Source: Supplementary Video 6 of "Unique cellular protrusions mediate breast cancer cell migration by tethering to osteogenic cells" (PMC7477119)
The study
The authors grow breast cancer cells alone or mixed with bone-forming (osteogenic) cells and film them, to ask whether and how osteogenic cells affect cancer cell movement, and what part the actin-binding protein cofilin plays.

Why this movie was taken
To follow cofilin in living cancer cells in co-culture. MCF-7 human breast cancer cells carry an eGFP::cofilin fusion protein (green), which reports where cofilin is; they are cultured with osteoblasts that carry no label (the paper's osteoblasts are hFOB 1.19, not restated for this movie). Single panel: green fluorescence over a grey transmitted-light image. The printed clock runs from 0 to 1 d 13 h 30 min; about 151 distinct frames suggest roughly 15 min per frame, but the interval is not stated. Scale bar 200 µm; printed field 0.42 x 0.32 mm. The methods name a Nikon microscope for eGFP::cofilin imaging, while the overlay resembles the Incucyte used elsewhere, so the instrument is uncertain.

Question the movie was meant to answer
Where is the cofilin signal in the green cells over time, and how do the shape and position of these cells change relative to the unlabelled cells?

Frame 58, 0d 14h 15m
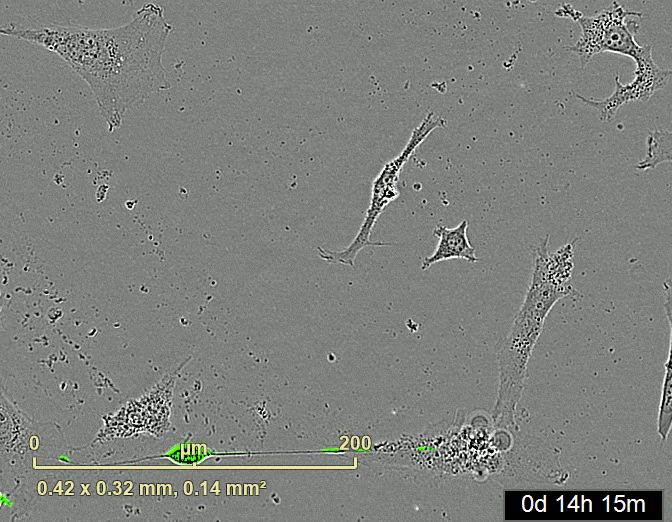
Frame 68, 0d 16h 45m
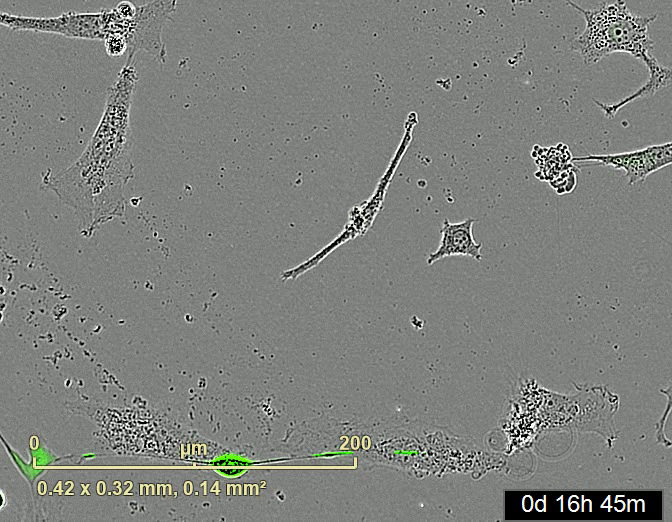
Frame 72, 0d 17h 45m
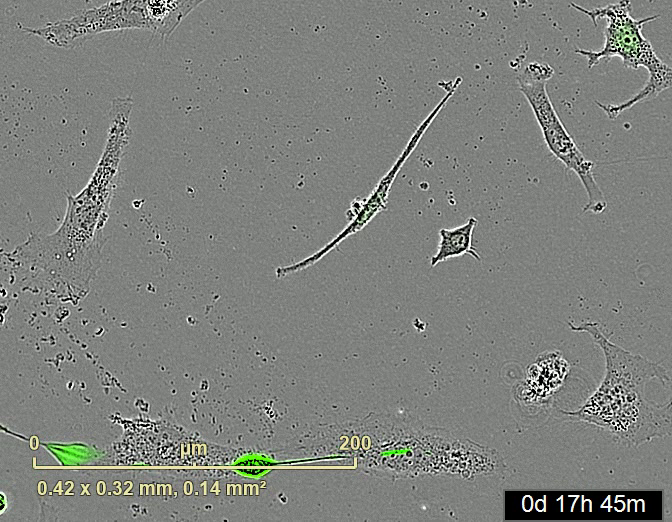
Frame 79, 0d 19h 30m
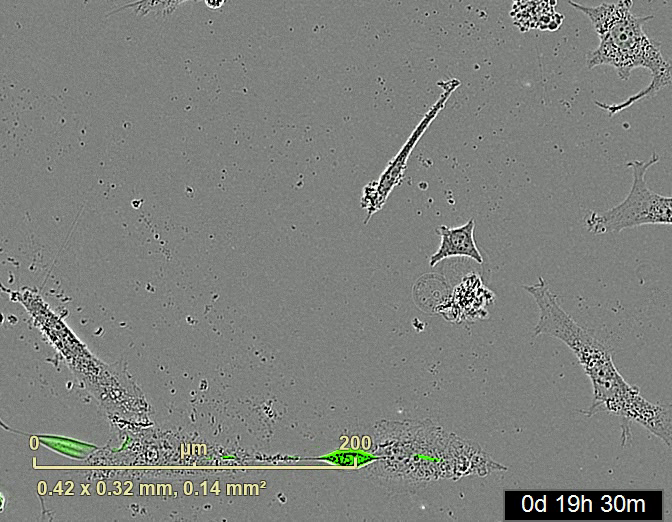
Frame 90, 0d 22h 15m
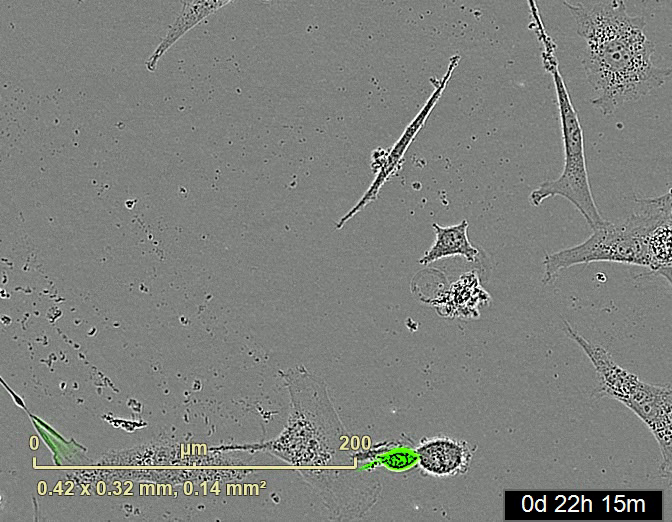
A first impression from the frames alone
A straight, sharp-ended cofilin needle lies over the unlabelled neighbour, tilts, grows and then shrinks to a spot. Seen: a narrow band persists for about 9 h, separated by dark stretches from the labelled body. It stays nearly straight while its tilt changes (down at frame 65, up at 69-73, down again at 78-82). It lengthens from about 10 to 20 µm, then shrinks to 7 µm and fades as the neighbour rounds. Known: overexpressed or stress-activated cofilin can form rigid cofilin-actin rods. Inference: this could be such a rod in the process tip, a thick process segment, or cofilin-containing material left on or passed into the neighbour. The notes did not consider a rod or transfer.

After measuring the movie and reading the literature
Rod-like cofilin band at a tether's far end
In one filmed breast cancer cell, a straight bright band of tagged cofilin at the far end of a long tether rides over the neighbouring cell for about eleven and a half hours, lengthens several-fold and then shrinks as the cancer cell body pulls up to it; it looks like the rods that overproduced tagged cofilin is known to form, but that identity was not tested.

First, the limits. This is one cell in one movie, and the tests that would identify the band (free dye, membrane dye, actin stain, FRAP, R21Q cofilin) were not done by the authors in this movie and cannot be done here.

A cancer cell carrying eGFP::cofilin is joined by a long thin process to an unlabelled neighbour, taken to be an osteoblast. Green along the process is broken into short bands, and the farthest lies over the neighbour. It is real: found in 44 of 47 frames from 43 to 89, about 11.5 h. It grows from 5 to about 20 µm, then shrinks to about 8 µm before the neighbour has fully rounded. It tilts one way and back while bowing by only about 2% of its length.

Thickness alone explains it poorly. In early frames strand beside the cell body has contrast as strong as the bands but is mostly several-fold dimmer in green. That comparison fails later, when the strand near the body brightens too. The cell's opposite process carries a similar band. A second green cell does not: it has streaked swellings, so the count is 1 of 2 cells. Three movies with other labels show no such bars in the frames sampled. Supplementary Fig. 3a shows straight, sharp-ended rods in both its fields.

The paper reports cofilin in 'small bands' near flexible regions and cites this movie, so banding is published. The text I read does not identify rods or follow their length. The construct is wild-type cofilin-EGFP, and even modest overexpression of wild-type cofilin-FP makes spontaneous rods in neurons. Immunolabelled cofilin in Fig. 3d is continuous. I infer, untested, that the bars are probably cofilin-actin rods (60%) promoted by the reporter.

Was cofilin passed to the neighbour? Probably not. Signal in the gap is above both control lines in 15 of 16 frames from 67 to 83, but absent in frames 54-66. A faint spot lies beyond the band. The band shortens as the body arrives, leaving none beside it, and none is seen in 11 sampled later frames. This fits a process tip being reeled in. The early dark gap, and a diffuse patch within the rounding neighbour, keep transfer open at about 8%.

The finding is sound as description and mostly ordinary; what is new is one rod's time course, and its main use is a caution about the reporter.

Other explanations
1. Local thickening of a continuous process holding diffuse cofilin (about 25%). For: strand bands coincide with raised transmitted-light contrast; the second green cell has spindle swellings with streaks; free label fills spindle swellings of the tether in Suppl. Video 3. Against: equally contrasted strand near the body is mostly much dimmer at frames 54-59; no spindle outline visible over the neighbour; straight at 20 µm.
2. Ordinary cofilin-decorated actin bundle in the process tip (about 10-15%). For: the paper reports cofilin aligned with actin along the protrusion. Against: discrete bright segments with dark strand between them.
3. Cofilin material transferred into, or left on, the neighbour (about 10%; this is a question of place and can overlap 1-2 or the rod). For: first seen at frame 43 already over the neighbour, ahead of the visible strand end; no gap signal in frames 54-66; a diffuse patch inside the neighbour's outline as it rounds at frames 87-88. Against: collinearity, gap signal in 15 of 16 later frames, a similar band on a free strand, loss as the body arrives. Texture tracking of the neighbour could not decide it.
4. Display, label or bleed-through artefact (under 3%). The band moves smoothly for 11.5 h and is far above off-axis signal; only frames 47-49 are affected by the label.

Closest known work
Nearest for the phenomenon: PMC3877059 (opened by passages): wild-type cofilin-mRFP overexpression, even modest, makes spontaneous persistent rods in neurons, worsened by imaging photostress; R21Q avoids it. Same: tagged wild-type cofilin, rods in thin processes. Differs: neurons, mRFP, no contact with another cell type.
Nearest for the setting: PMC7477119 (source; opened by passages, Fig. 3, Suppl. Fig. 3): same cells and banding; no rod identification or kinetics in what was read.
PMC3972149 (opened by passages): cofilin-actin rods in melanoma cells after cucurbitacin B, so cancer cells can make them. Differs: drug-induced, immunostained, not in tethers.
PMC8635511, PMC8119500, PMC9535683 (abstract openings only): rods under stress in Dictyostelium and neuronal cells, and a review. PMC11645149, PMC7601615 (abstract openings only): tumour-stroma tunnels or nanotubes in breast cancer. A search for intercellular transfer of cofilin rods gave no direct case.
Left as new: only the time course (growth, tilt, shrinkage) of one rod-like band at a heterotypic tether's far end, n = 1.

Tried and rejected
Texture matching of the neighbour against band motion: match scores mostly 0.2-0.5, only 5 usable; their correlation was -0.9, opposite to co-movement, but too few and too poor to use. First band tracker jumped to the strand band and was discarded. First strand trace lost the strand at frame 56 and was replaced by a minimum-cost path. Body-tip distance before frame 82 is unreliable because strand bands and scale bar join the segment. One crop (frame 112) in the after-tether check missed the cell. Other movies were sampled as sheets, not every frame. Whether the neighbour's later rounding is division or stress was not resolved.

